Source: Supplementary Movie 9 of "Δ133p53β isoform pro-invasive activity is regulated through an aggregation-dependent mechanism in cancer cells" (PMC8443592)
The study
The authors study Δ133p53β, a shortened natural form (isoform) of the p53 protein, in human cancer cells. They ask how its activity is regulated and how protein partners, including isoforms of the related protein p63, bear on cell behaviour.

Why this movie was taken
It belongs to a set of time-lapse films of MCF-7 human breast cancer cells (mock transfected, each protein alone, or two together). Here the cells were transfected to co-express wild-type Δ133p53β fused to EGFP and the p63 isoform ΔNp63γ. It is a single panel: grey is differential interference contrast (DIC), showing all cells; green should be the EGFP-tagged Δ133p53β, so it marks cells making that protein. No colour is described for ΔNp63γ. Filming covers 4 to 20 h after transfection; the methods give one image every 10 min. There are 100 frames. No clock or scale bar is visible in the frames seen.

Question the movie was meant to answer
What do the cells look like and how do they behave over time when both proteins are expressed, and where and when does green signal appear?

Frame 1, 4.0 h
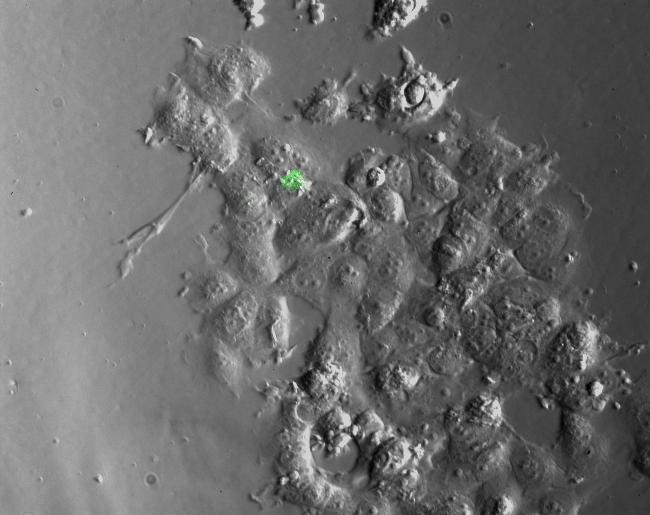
MCF-7 cells are epithelial breast cancer cells that grow as cohesive islands, and here most form a flat, spread sheet with neighbours in contact and round nuclei with visible nucleoli. MCF-7 cells are known to retain wild-type p53, which works as a tetramer that binds DNA and switches on arrest and death genes. Δ133p53β lacks both N-terminal transactivation domains and part of the DNA-binding domain, its β C-terminus replaces part of the oligomerisation domain, and it is more prone to aggregate [PMC7698932], so its activity probably depends heavily on protein partners. ΔNp63γ, which also lacks the full N-terminal transactivation domain, is one candidate. The experiment asks whether co-expressing them changes where Δ133p53β accumulates and how cells adhere, move or survive.

At 4 h the population is mostly intact but already uneven. Several cells at the colony edge and within it are rounded, granular or blebbed, suggesting stress or death, possibly from transfection; one edge cell keeps a long, branched protrusion anchored to the substrate. EGFP signal sits in a single compact, granular patch on one cell near the upper margin. This could be early, clustered Δ133p53β, but 4 h is soon for strong expression, so autofluorescent dying material remains possible. ΔNp63γ is unlabelled, so co-expression in any one cell cannot be confirmed.

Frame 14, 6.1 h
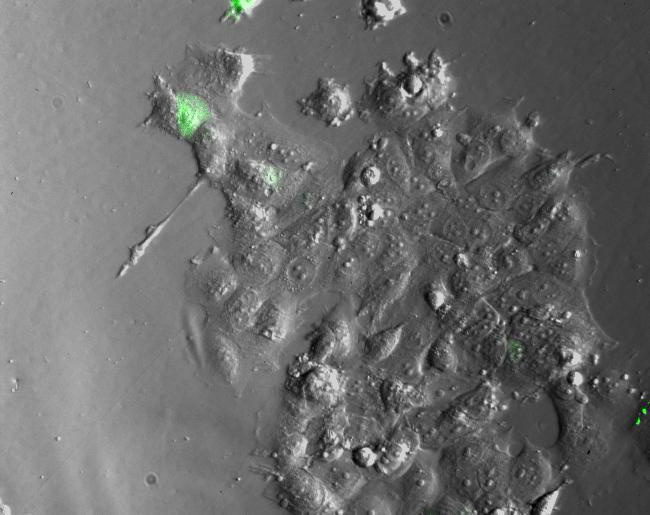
A few cells are now making Δ133p53β-EGFP. The clearest is at the upper-left colony edge, where signal is absent at first, faint at 5.0 h and steadily brighter to 6.1 h. This gradual rise fits plasmid transcription, translation and EGFP maturation. The smooth signal fills a nucleus-sized or slightly larger region, so the protein is probably nuclear or nuclear plus perinuclear; without a nuclear marker this stays open. A dimmer, speckled, nucleus-sized patch appears in a cell on the right of the sheet at 4.8 h, peaks at about 5.5 h and is already fading by 6.1 h, so this expression may be brief or barely above detection.

The first patch falls to about half between 4.8 and 5.0 h instead of building up, and it does not recover when focus sharpens at 5.8 h. Loss or turnover of the labelled material is therefore more likely than defocus, though its identity remains uncertain. Bright clumps in detached material at the margins could be dying expressers or autofluorescence.

Unlabelled cells stay motile: neighbours close a gap low in the colony, and the right edge spreads a broad lamella. The edge cell's branched protrusion narrows to a taut strand, probably under contractile tension. The sharper granules from 5.8 h mainly reflect refocusing.

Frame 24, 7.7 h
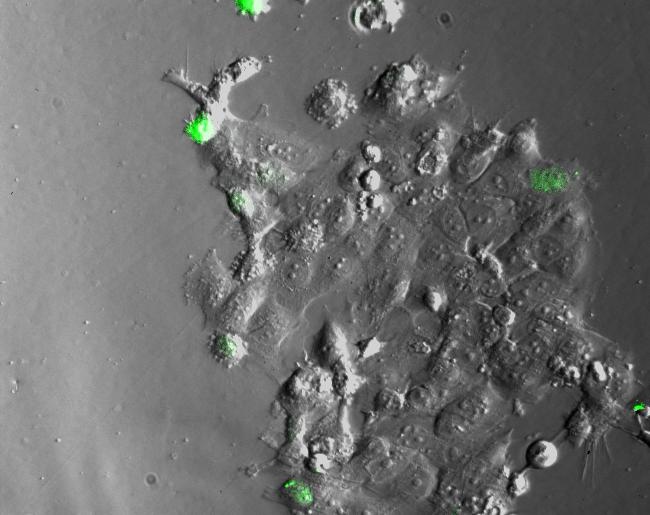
More cells have begun making detectable Δ133p53β-EGFP, while the colony edge shifts from spreading to contraction. Signal emerges at the upper-right margin by 6.6 h, in a lower-edge cell by 6.9 h and in a left-edge cell by 7.1 h, a staggered onset that fits cell-to-cell differences in plasmid uptake and expression. The new signal is mostly speckled or patchy, possibly clustered protein, but its compartment is unclear. The dim patch inside the right of the sheet is lost by 6.6 h, so it did not persist as a stable expresser.

The brightest upper-left expresser compacts and rounds; rounding may concentrate its signal as well as continued synthesis. Its neighbour's sheet-like lamella collapses into branched processes, and the long strand retracts by 6.9 h, suggesting actomyosin contraction with weakening adhesion. At the lower right the gap widens as cells pull into strands and leave retraction fibres. One unlabelled cell there becomes a smooth sphere at 7.6–7.7 h, still tethered to its neighbour, with a condensed central mass, so it is probably entering mitosis rather than collapsing. Many contracting cells lack visible EGFP, so transfection stress, undetected expression or neighbour effects remain possible; death is not established.

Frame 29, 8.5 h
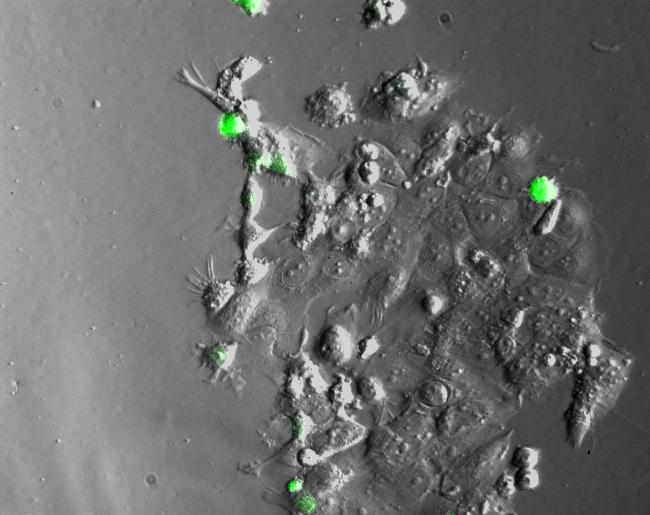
The contraction now breaks the sheet, and expressers are among the cells rounding up. At the upper right, the Δ133p53β-EGFP cell changes from a flat, speckled patch to a spiky, then compact, bright ball, mostly between 7.9 and 8.2 h. Such fast brightening probably owes more to retraction stacking the protein into a thicker cell than to new synthesis, so brightness is not a simple measure of amount.

At the left edge, two dim expressers and unlabelled neighbours pull into a narrow chain. A gap opens behind them by 8.4 h and widens by 8.5 h, as if actomyosin tension exceeds adhesion. A lower neighbour draws in its lamella, leaving retraction fibres. At the lower right, the taut strand releases and its cell recoils toward the colony.

The rounded unlabelled cell nearby divides. Its chromosomes form a band across the smooth sphere through 8.4 h, as in metaphase, and by 8.5 h two equal daughters lie side by side. At least one cell can therefore still complete mitosis while its neighbours contract. Contraction without visible EGFP still prevents attributing it to Δ133p53β and ΔNp63γ.

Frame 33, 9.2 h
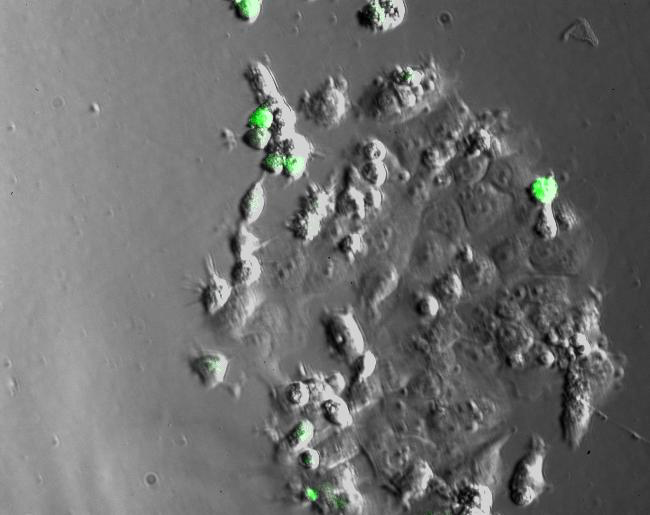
The upper-left group of Δ133p53β-EGFP cells is losing its hold on the substrate. The flat area carrying two dim patches draws in its lamella from 8.7 h, and by 9.0 h it trails fine retraction fibres. Between 9.0 and 9.2 h the group's outer branched protrusion disappears and the cells snap inward into a tight clump of round bodies; the two patches now lie in two separate round bodies, so they were probably two cells. Slow contraction followed by sudden recoil fits actomyosin tension outlasting the last adhesions. The bridge to the chain below thins to a thread, yet cell contacts within the clump hold.

Expressers stay intact and keep their signal, so rounding is clear but death is not. Faint, patchy signal also strengthens in a granular cell at the upper margin. Unlabelled cells beside the clump contract too, while most interior cells stay flat to 9.0 h; the later loss of their nuclear detail is mainly refocusing.

At the lower right, the two daughter cells flatten and extend processes from 8.7 h, as expected for respreading after mitosis, but by 9.2 h they have drawn together again beside a rounded neighbour.

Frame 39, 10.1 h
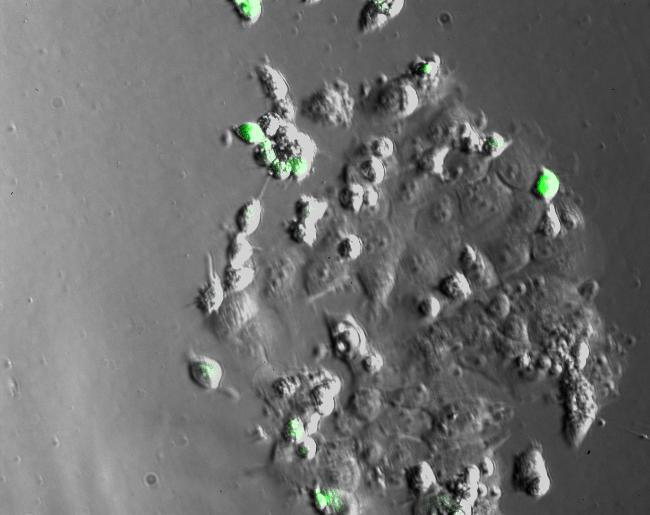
Contraction slows into consolidation: the upper-left Δ133p53β-EGFP cells stay stuck to one another while their grip on the substrate keeps shrinking. The clump draws in gradually, trailing short retraction fibres, and its brightest cell bulges outward, still smooth and intact. At the upper right the expresser loses its spiky surface by 9.5 h and stays bright on a stalk-like neighbour, with no visible rupture or loss of signal. The isolated left-edge expresser pulls in its process and rounds, its dim signal central but not clearly nuclear.

Expression is still recruiting new cells. Faint signal appears at 9.7–9.8 h in a narrow cell inside the upper-right margin and strengthens as that cell compacts, so concentration may contribute. The bottom-edge patches also brighten.

Many unlabelled interior cells remain flat with clear nucleoli through 10.0 h, confirming that the earlier loss of detail was refocusing, though others round. At the lower right, the two daughters of the recent division stay packed with a rounded neighbour instead of spreading again, so even newly divided cells fail to keep their hold on the substrate.

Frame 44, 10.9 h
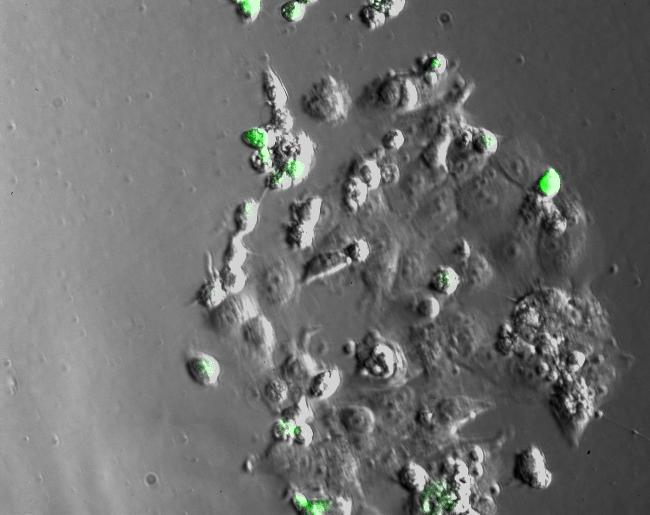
Contraction now reaches the colony's interior, and the right flank tears away from the sheet. The granular cells there stay continuous with their inner neighbours through 10.6 h, then pull back between 10.8 and 10.9 h into a spiky-edged clump beside a new gap. As before, tension probably builds slowly until the last junctions or substrate adhesions fail. In the middle, a flat unlabelled cell draws into a thick ridge, and a cell holding a large round inclusion (a vacuole or possibly an engulfed cell) loses its pointed anchors by 10.8 h and rounds.

An interior cell that was already compact at 10.1 h first shows speckled Δ133p53β-EGFP at 10.6 h, and the signal persists. Here compaction preceded detectable signal, so rounding may have concentrated low-level protein, or stress may have come first. Patchy signal also strengthens in the lower cluster.

The brightest upper-left expresser turns from smooth to lobed and uneven. This could be blebbing and early death, but the cell keeps its signal, so rupture is not evident.

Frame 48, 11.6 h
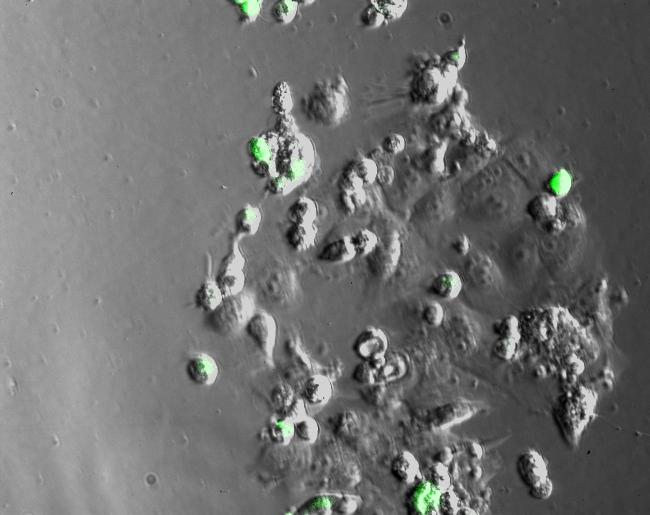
One Δ133p53β-EGFP cell now probably dies, the first clear loss of an established expresser. The narrow cell inside the upper-right margin, which had compacted as its signal rose, loses that signal between 10.9 and 11.1 h, and only small, beaded bodies remain there. Such an abrupt loss fits membrane rupture and leakage of soluble protein, but detachment of the rounded cell could look the same. The signal stays absent in later focal planes, so defocus is unlikely.

Tension keeps breaking up the colony. The upper-margin group contracts mainly between 11.3 and 11.4 h, leaving retraction fibres on the substrate. The left chain's top expresser rounds, yet a fine thread still ties it to the upper-left clump at 11.6 h, so these cells hold one another longer than they hold the substrate. The central inclusion-bearing cell resolves into separate, ring-like bodies, perhaps fragmentation or release of an engulfed cell.

Signal in the lower cluster becomes stronger and more compact. Flat unlabelled cells near the brightest upper-right expresser keep their borders and nucleoli, so the damage is not uniform.

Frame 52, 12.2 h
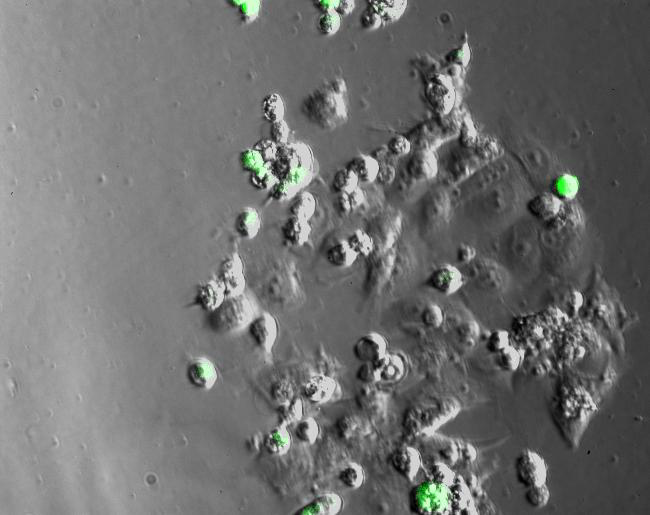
Contraction no longer runs one way: expressers keep losing attachments while some unlabelled cells relax and spread again. On the left, the stretched tether between the chain's top Δ133p53β-EGFP cell and its unlabelled neighbour thins to a barely visible strand between 11.9 and 12.2 h. The expresser rounds but is not isolated: a short, taut thread still links it to the upper-left clump. In that clump, one expresser becomes more lobed and partly divided by 12.2 h. This is consistent with blebbing or early fragmentation, though retained signal argues against wholesale leakage. The upper-right expresser is now a nearly smooth sphere, with no sign of rupture. Beside the right flank, a small rounded cell shows bright Δ133p53β-EGFP at 12.1 h but none at 12.2 h, probably because it turned or shifted focus.

In the upper-margin group, a flattened bridge extends toward the inner row from 11.8 h, and the large compact mass shrinks to a smaller oval body at 12.1 h, perhaps as part of it spreads. The right flank also flattens and regains thin margins, so its earlier retraction was not simply irreversible death. Rounding and recovery in cells without visible EGFP suggest fluctuating adhesion and tension, although undetected expression remains possible.

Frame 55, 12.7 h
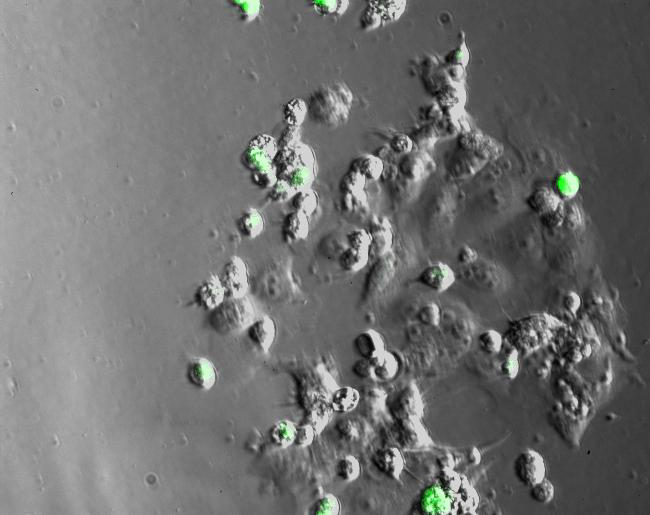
Contraction now moves through the lower interior, where cells that had been flat pull their margins in. The ridge-like cell there narrows and turns upright by 12.6 h, widening the gap toward the right flank while it stays anchored by a taut lower strand. To its left, a ruffled cell holds its spread until 12.6 h, then draws in with fine retraction fibres by 12.7 h. This slow build-up and late release again fits actomyosin tension against failing adhesions. A neighbouring rounded cell becomes a coarse-textured oval, suggesting condensation or vacuolation, possibly dying.

The small rounded cell beside the right flank that flashed at 12.1 h shows Δ133p53β-EGFP again: faint at 12.4 h, clear at 12.6 h and still present at 12.7 h. Its return shows that the protein was not lost in between. The labelled part probably turns in and out of view, so a single unlabelled frame does not show that a rounded cell lacks the protein.

The upper-left clump loosens into more distinct bodies, but its expressers stay labelled; the upper-right expresser remains an intact sphere.

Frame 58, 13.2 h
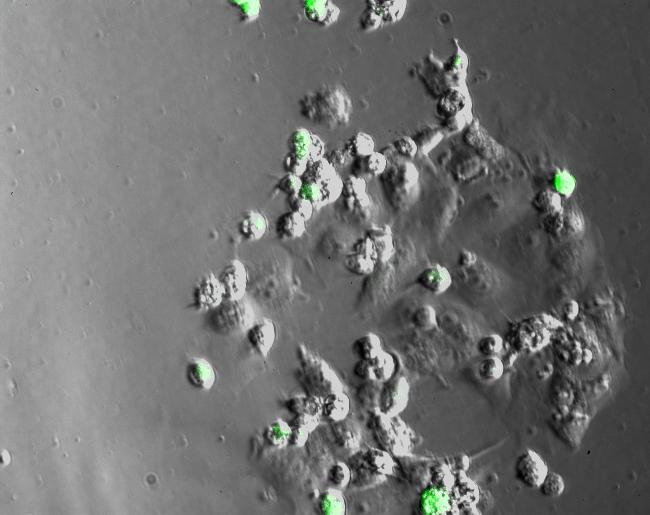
Tension now works in two ways, splitting cells apart in the lower interior and pulling the upper-left clump back toward the colony. There, the unlabelled cell at the clump's tip swings inward and meets the inner row of rounded cells by 13.2 h, while a Δ133p53β-EGFP cell shifts from the outer edge to the top. Surviving cell contacts probably transmit the pull once substrate grip is weak.

In the lower interior, the upright ridge pinches at a waist by 12.9 h. Its upper part then rounds into a smooth oval that shows faint signal by 13.2 h, so it may be a separate, compacting cell with low expression.

The small expresser beside the right flank brightens at 12.9 h, dims at 13.1 h and has no visible signal at 13.2 h, although a round body remains. Because its signal had already vanished and returned between 12.1 and 12.6 h, rotation or a focus change explains this at least as well as leakage through a damaged membrane. Other established expressers keep their signal.

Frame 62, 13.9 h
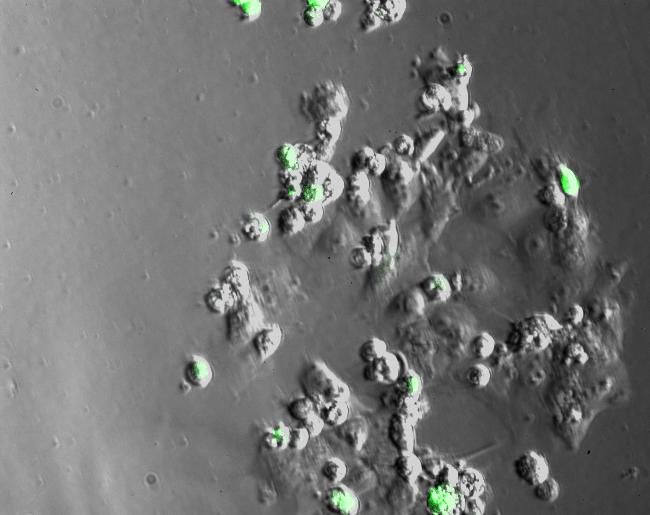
The lower interior shifts from a torn sheet to a column of compact cells, and one member is now clearly making Δ133p53β-EGFP. The oval that showed only faint signal at 13.2 h shortens from 13.4 h and is a small, brightly labelled round cell by 13.7–13.9 h, supporting the earlier guess of low expression. Compaction probably concentrated the protein, perhaps alongside continued synthesis. The ruffled cells below it draw into a narrow upright chain, held together by contacts as they lose spread area. Very faint, speckled signal also appears at 13.7 h in the thin tail of the central group and persists, so detectable expression need not follow full rounding.

The upper-right expresser elongates from a sphere to a spindle by 13.7 h. It is probably re-anchoring or being pulled by its neighbour, and its strong signal argues against rupture.

The upper-left clump's unlabelled tip cell leaves the inner row and joins the isolated granular cell by 13.5 h, forming a bridge, so its earlier inward pull was reversible.

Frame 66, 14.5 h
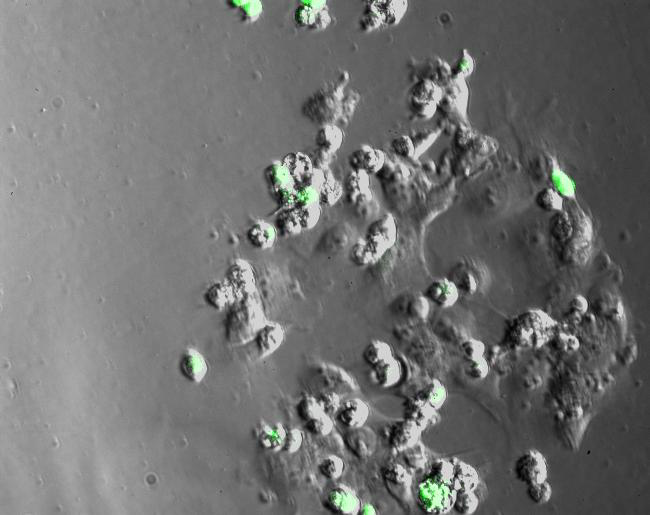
Adhesion and tension are being redistributed, so cells here round up while their neighbours spread. In the lower interior, the chain headed by the Δ133p53β-EGFP cell tapers and lets go of the cluster below it by 14.0 h, then shortens into a stack of compact, lobed bodies. The top expresser stays labelled, although its signal looks paler and more diffuse by 14.5 h, perhaps from a shape or focus change. A thin tether now links the stack to its left neighbours, so some attachment persists.

Beside it, a raised unlabelled cell flattens from 14.0 h and shows a round nucleus by 14.2 h, and the adjoining mass thins to a low, curved margin as a smooth round cell separates from it. These cells are therefore still adhesive and probably viable.

At the upper left, the bridge shortens and its tip cell rounds by 14.3 h, while the granular cell above extends a new protrusion. Two rounded cells near the right flank come together by 14.2 h, with only marginal signal in one at 14.5 h.

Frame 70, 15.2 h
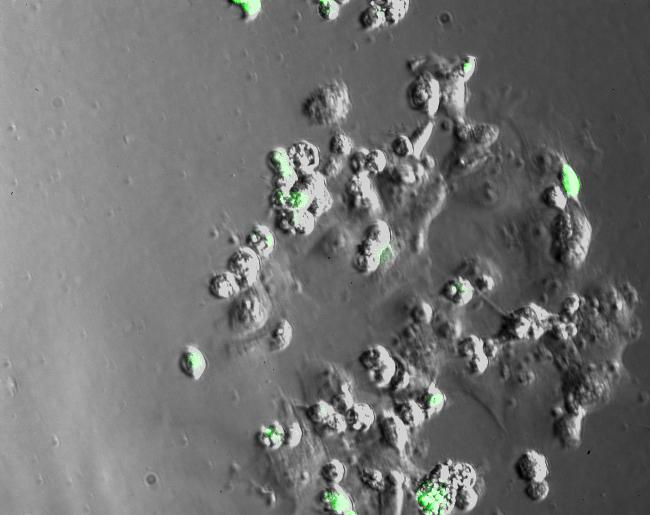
Contraction returns to the cells that had just spread, while one cell accumulates Δ133p53β-EGFP without rounding first. Beside the rounded central pair, the faint signal in the group's thin tail, first seen at 13.7 h, strengthens into a diffuse, roughly nucleus-sized patch by 14.8 h and persists. Because that cell is still low and flat, continued synthesis is more likely here than concentration by rounding; its compartment remains uncertain.

In the lower interior, the curved lamella collapses between 14.5 and 14.8 h, leaving retraction fibres, and the nearby flattened cell loses its visible nucleus and outline, so the respreading was transient. The stack bends and splits by 15.0 h, freeing an angular lower cell, while its top expresser stays labelled.

On the left, elongated cells separate into rounder bodies, and the right flank's pointed tail draws in by 15.0 h. The granular upper cell loses its protrusion and its bridge. Since several of these cells lack visible EGFP, the cause stays open.

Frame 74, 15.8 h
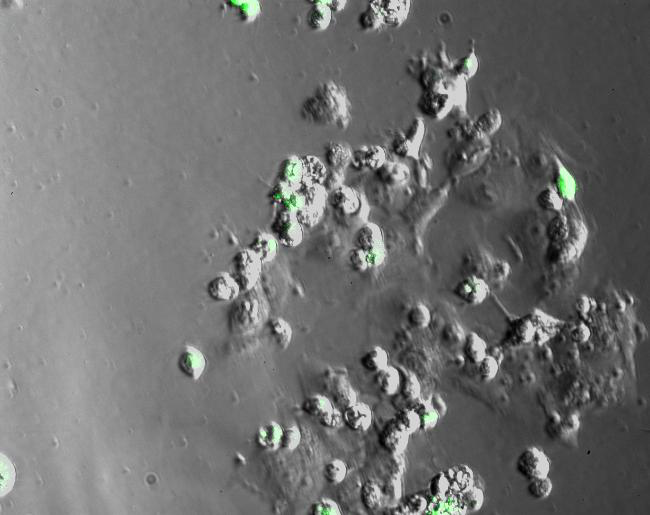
The central cell that built up Δ133p53β-EGFP while flat now rounds up. Its signal stays diffuse through 15.6 h, then gathers into a small, patchy round body beside its neighbours by 15.8 h, leaving fine retraction fibres. Here expression clearly preceded rounding, unlike in several earlier cells, though one case does not establish cause. The interior expresser first seen at 10.6 h keeps its patchy signal without a clear rise, and its tether to the granular cell at the right flank thickens, so a rounded, labelled cell can hold a contact for hours.

A round body enters at the far-left limit of the field at 15.6 h, over bare substrate, and shows weak signal by 15.8 h. It is probably a detached expresser drifting in, its membrane still retaining protein.

The upper-margin group contracts into a spiky mass by 15.8 h and parts from the wedge-shaped cell below. In the lower interior, the compact pair separates into distinct round bodies by 15.5–15.6 h. The right flank instead flattens while its lower tail shrinks to small round bodies, so spreading and retraction still coexist; fragmentation there remains possible.

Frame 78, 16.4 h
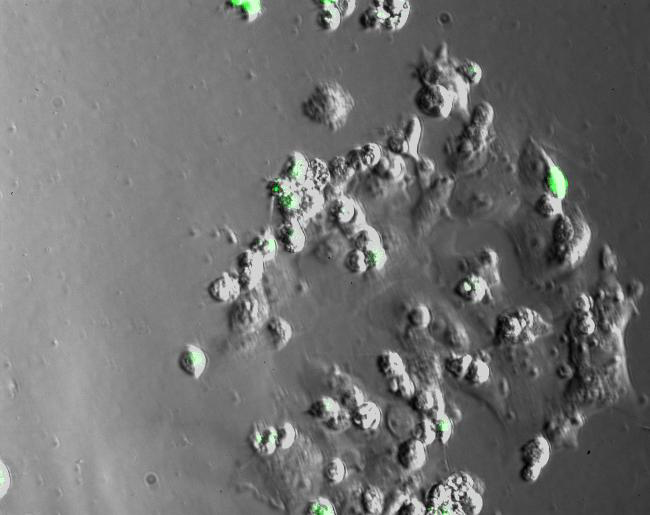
Tension in the lower right outlasts its anchors, and a strained chain of cells comes apart almost at once. Through 16.3 h the granular unlabelled cell is held between the Δ133p53β-EGFP cell's tether, the rounded pair and the right flank. By 16.4 h these bridges are gone and the cell sits alone as an oval with a low, thin margin. The flank simultaneously draws into a narrower sheet with a taut, concave edge, so its contraction probably broke the links, though earlier weakening of contacts is equally possible. The released expresser stays round, intact and labelled.

In the lower interior, the long foot beneath the stack is lost by 16.1 h and its cells round. Their labelled neighbour keeps its signal and a fine fibre on the substrate. A flat, round outline exposed beside them from 16.1 h may be a spread cell's nucleus or a dead remnant. The lower-edge cluster shifts outward, carrying its bright expresser mostly out of view, so the fading signal there does not show that the cell lost its protein.

The upper-right expresser remains bright beside a spread, wedge-shaped unlabelled cell, so adhesion loss is still uneven.

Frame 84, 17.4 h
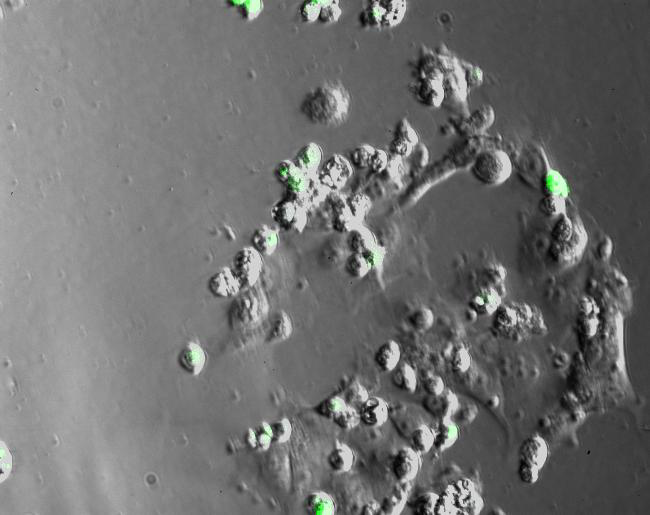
The last broad, flat cells inside the colony now give way, opening a large space beside the brightest Δ133p53β-EGFP cell. One unlabelled cell there still shows a round nucleus with nucleoli at 16.9 h. Its margins pull in by 17.1 h, it hangs as a teardrop by 17.3 h, and it is a smooth sphere by 17.4 h. This speed fits release of strained adhesions under actomyosin tension, but mitotic rounding is also plausible because the surface is smooth and unblebbed. Its spindle-shaped neighbour lengthens, then swings into a rod reaching toward it, probably pulled through surviving contacts.

The bright expresser shortens into a compact, uneven body by 17.4 h, perhaps after losing an anchor or through early blebbing, while retaining its signal. The rounded central expresser instead shows a tapered process from 16.9 h, so it is still attached or re-anchoring. Rounded cells at the upper limit of the field, labelled on and off before this interval, still carry signal. With visible EGFP absent from the collapsing cell, its link to the expressed proteins remains open.

